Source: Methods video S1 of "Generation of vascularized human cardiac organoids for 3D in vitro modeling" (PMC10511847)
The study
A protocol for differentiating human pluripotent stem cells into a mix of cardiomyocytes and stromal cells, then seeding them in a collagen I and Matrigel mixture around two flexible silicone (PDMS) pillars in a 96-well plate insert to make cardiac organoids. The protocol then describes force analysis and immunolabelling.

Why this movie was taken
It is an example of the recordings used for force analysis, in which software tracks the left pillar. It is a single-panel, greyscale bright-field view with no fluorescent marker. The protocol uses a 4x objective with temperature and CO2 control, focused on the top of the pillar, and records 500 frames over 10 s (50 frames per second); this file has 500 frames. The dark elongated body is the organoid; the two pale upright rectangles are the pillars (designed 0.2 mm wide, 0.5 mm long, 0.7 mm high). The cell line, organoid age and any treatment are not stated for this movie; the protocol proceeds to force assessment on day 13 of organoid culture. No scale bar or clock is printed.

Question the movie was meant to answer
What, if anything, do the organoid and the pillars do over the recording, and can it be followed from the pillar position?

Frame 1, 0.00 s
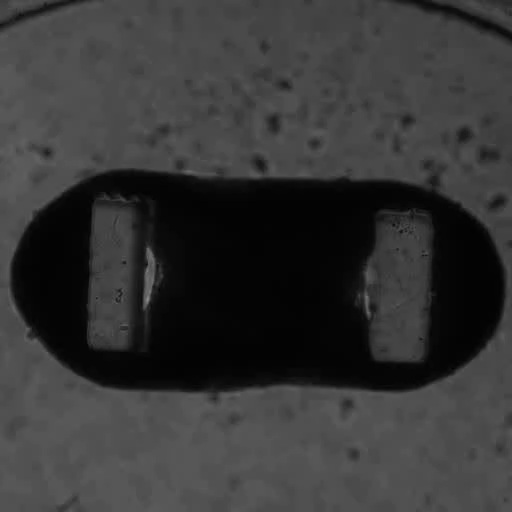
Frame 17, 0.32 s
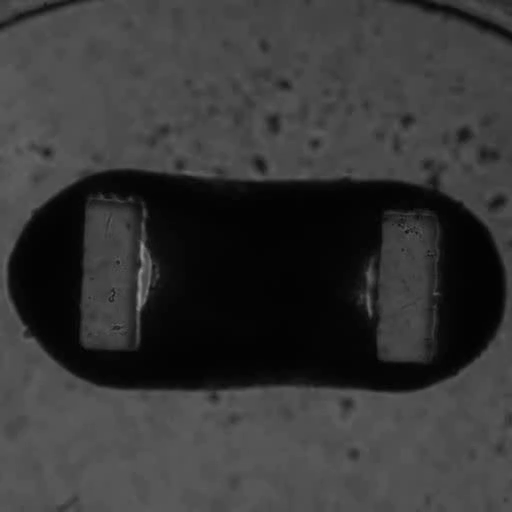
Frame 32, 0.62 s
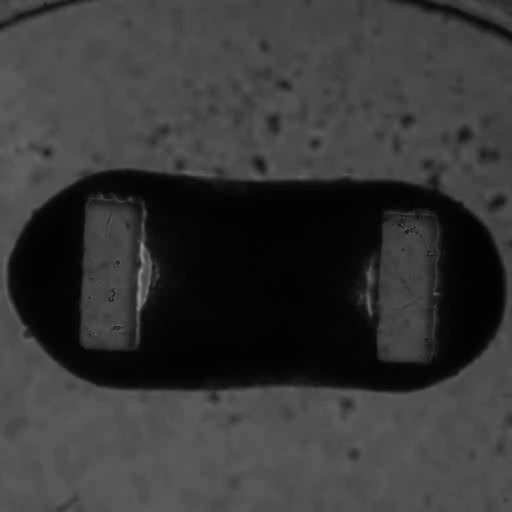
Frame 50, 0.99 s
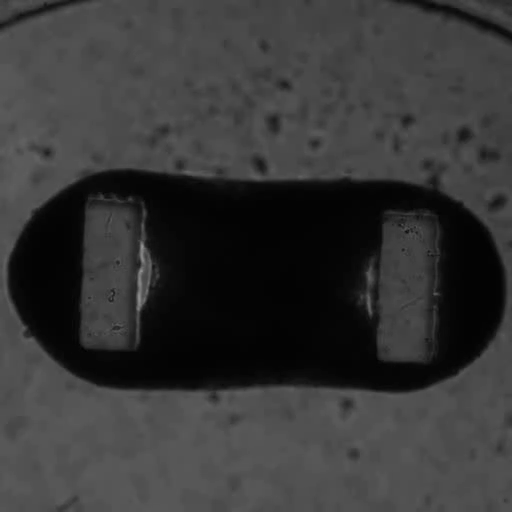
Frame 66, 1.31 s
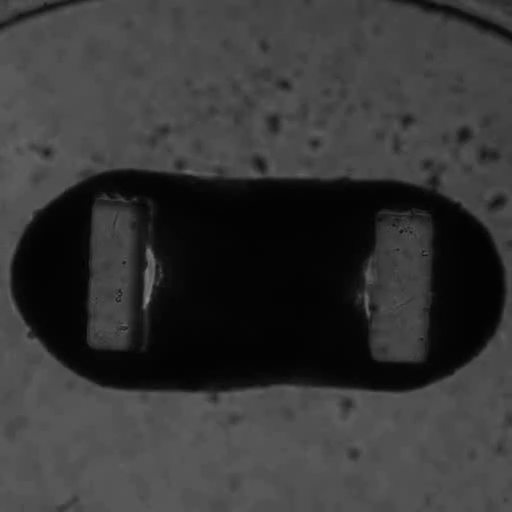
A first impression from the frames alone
The tissue widens less than the pillar-top shortening predicts, and the deficit matches the reduced travel of the left tissue end. Frames and notes: the pillar tops approach by about 4-5% of their spacing per beat, but the mid-section widens by only about 1%, and the tissue end outside the left pillar moves about 40% as far as the pillar top. Established mechanics: a constant-volume muscle that widens equally in both transverse directions should widen by about half its shortening, so roughly 2% here. Inference: if the muscle grips the posts well below their free ends, its true shortening would be about 40% of the tip value (about 1.8%), predicting about 0.9% widening, close to what is seen. Two separate measurements then agree that tip travel overstates muscle shortening. For an ideal uniform cantilever with a point load, 40% would place the load near half height, and the same tip travel would mean about three times the force calculated for tip loading. Alternatives: the tissue thickens more in the unseen vertical direction, or the end cap stretches.

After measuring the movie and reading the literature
Heart tissue moves less than its pillar tips
In all seven full heartbeats of one lab-grown heart tissue, the pillar tips moved further than the tissue visible beside them and the tissue widened little, but the two ends behaved so differently that the film cannot show how high on the pillars the tissue pulls.

The test that would settle this claim, a side view of tissue height and thickness, does not exist, and there is one organoid. The part the film can test, agreement between widening and end travel, came out against the claim.

The organoid beats regularly, and each beat draws the pillar tops together. The first reader noticed that the tissue widens less than this shortening suggests and that the left tissue end moves less than its pillar. Both are real in 7 of 7 full beats. The tops move 6.2 px (left) and 5.4 px (right), 4.8% of the inner gap or about 3.8% of centre spacing. Mean widening is 0.73%, and the left end moves 48-50% as far as its top. Drift is negligible.

The explanation fails at the other end. If end travel reported where the tissue grips a post, the right end should agree. It moves only 9-12% as far as its pillar top and first goes slightly outward, in 7 of 7 beats. Ideal-cantilever arithmetic would put the load at 0.58 of height on the left and 0.14 on the right, with force corrections of 2.5 and 34. Posts pulled by the same tissue, with similar tip travel, cannot differ so much. The claimed match used one end and one average width; widening is about 1% in the left and centre and almost nil near the right pillar.

Features at the inner faces give a better test. Those on the left move 54-62% as far as the tip and those on the right 36-40%, in 7 of 7 beats, and the tracker recovers imposed shifts to about 0.2 px. So tip travel exceeds the motion of the visible inner tissue. The ratio falls within each beat (left 1.04-1.23 to 0.54-0.62), unlike a rigid lever. The left slit narrows by about 3.5 px at one intensity level, though a higher level gives mixed results. The left end, by contrast, keeps a nearly steady ratio, which a lever would give. Gap closure or sliding at incompletely attached inner faces, with thickening elsewhere, fits best, but this is inference, and optical effects at the slit are not excluded. Loading below the tip may contribute.

The source protocol tracks the left pillar and reports force without discussing tissue height or widening in the text or Figures 1-4; its Matlab code could not be read. The nearest paper opened, PMC12683227, already reports that force depends on tissue height and that tissue does not fully adhere to the inner pillar face. Uneven deformation is also published. This is a useful caution of a known kind; the threefold force correction should not be drawn from this film.

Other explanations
1) First reader's reading: tissue grips both posts near mid-height and the width deficit measures this. ~10% as the main cause as stated; some sub-tip loading remains plausible (~50%). For: left end ratio 0.48-0.50 in 7 of 7 and nearly steady on the rise. Against: in the ideal-cantilever formula left 0.48 is load at 0.58 of height (force factor 2.5) while right 0.10 is 0.14 of height (factor 34); posts sharing nearly equal tension have similar tip travel (6.2 vs 5.4 px), so such different heights cannot be right. Also the right end reverses sign and inner-face ratios change within each beat, 7 of 7. Deciding test (side view) cannot be run.
2) Vertical thickening alone with full 4-5% shortening: ~15%. It could hide any width deficit but does not explain inner-face features moving 0.4-0.6 of the tips. Untested.
3) Tracking, focus, refraction or compression artefact as the main cause: ~5-10%. Against: 7 of 7 beats, rest control, imposed-shift control. For: features at a slit lit from below can shift optically as the post leans; right-end values are only 0.3-0.6 px.
4) Tissue held by the well floor at the right: ~5%; fits a nearly still right end, no direct evidence.

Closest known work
Nearest: PMC12683227 (opened, passages). Says pillar bending and absolute force depend on tissue z-position; assumes mid-pillar load, with stiffness defined as force at L/2 over tip displacement; incomplete adhesion to the inner pillar face leaves a transparent 'V-neck' shadow that disturbs tracking. Same: height problem and inner gap. Differs: other device; no widening or end-travel argument in the passages read.
PMC7181791 (opened, passages): force from cantilever deflection depends on vertical tissue position; tips are shaped to fix it.
PMC9126583 (opened, passages): tip formula assumes force at the post top rather than over a larger region.
PMC10965069 (opened, passages) and PMC13492994 (opened, passages): heterogeneous deformation in cardiac microbundles; the first says pillar tracking misses it. Other platforms.
PMC11343223 (opened, passages): force = displacement times beam stiffness; depth from 3D imaging.
PMC12259470 (opened, passages): Heart-Dyno organoids; passages returned did not discuss tissue height.
Not opened: PMC4195266, PMC7689187 on transverse expansion at constant volume. Mills 2017 and Voges 2023 did not appear in my searches.
Left as new: only the numbers for this one organoid and the changing inner-feature-to-tip ratio within a beat.

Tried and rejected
End travel as a height gauge: fails left versus right. Single-number mid-section widening: hides a left-right gradient. Threshold widths: unstable at the rim, especially x=300-340. Longitudinal motion along the rims by patch correlation: scatter mostly 0.2-0.8 px, not used. Left pillar-top patch correlation is modest (~0.5) because shading changes as the pillar leans, but the amplitude agrees with the moving pillar edge in the kymograph. Right slit threshold edge: appears to follow the pillar. Slit width at level 85: mixed, one line of a multi-line band is picked up.

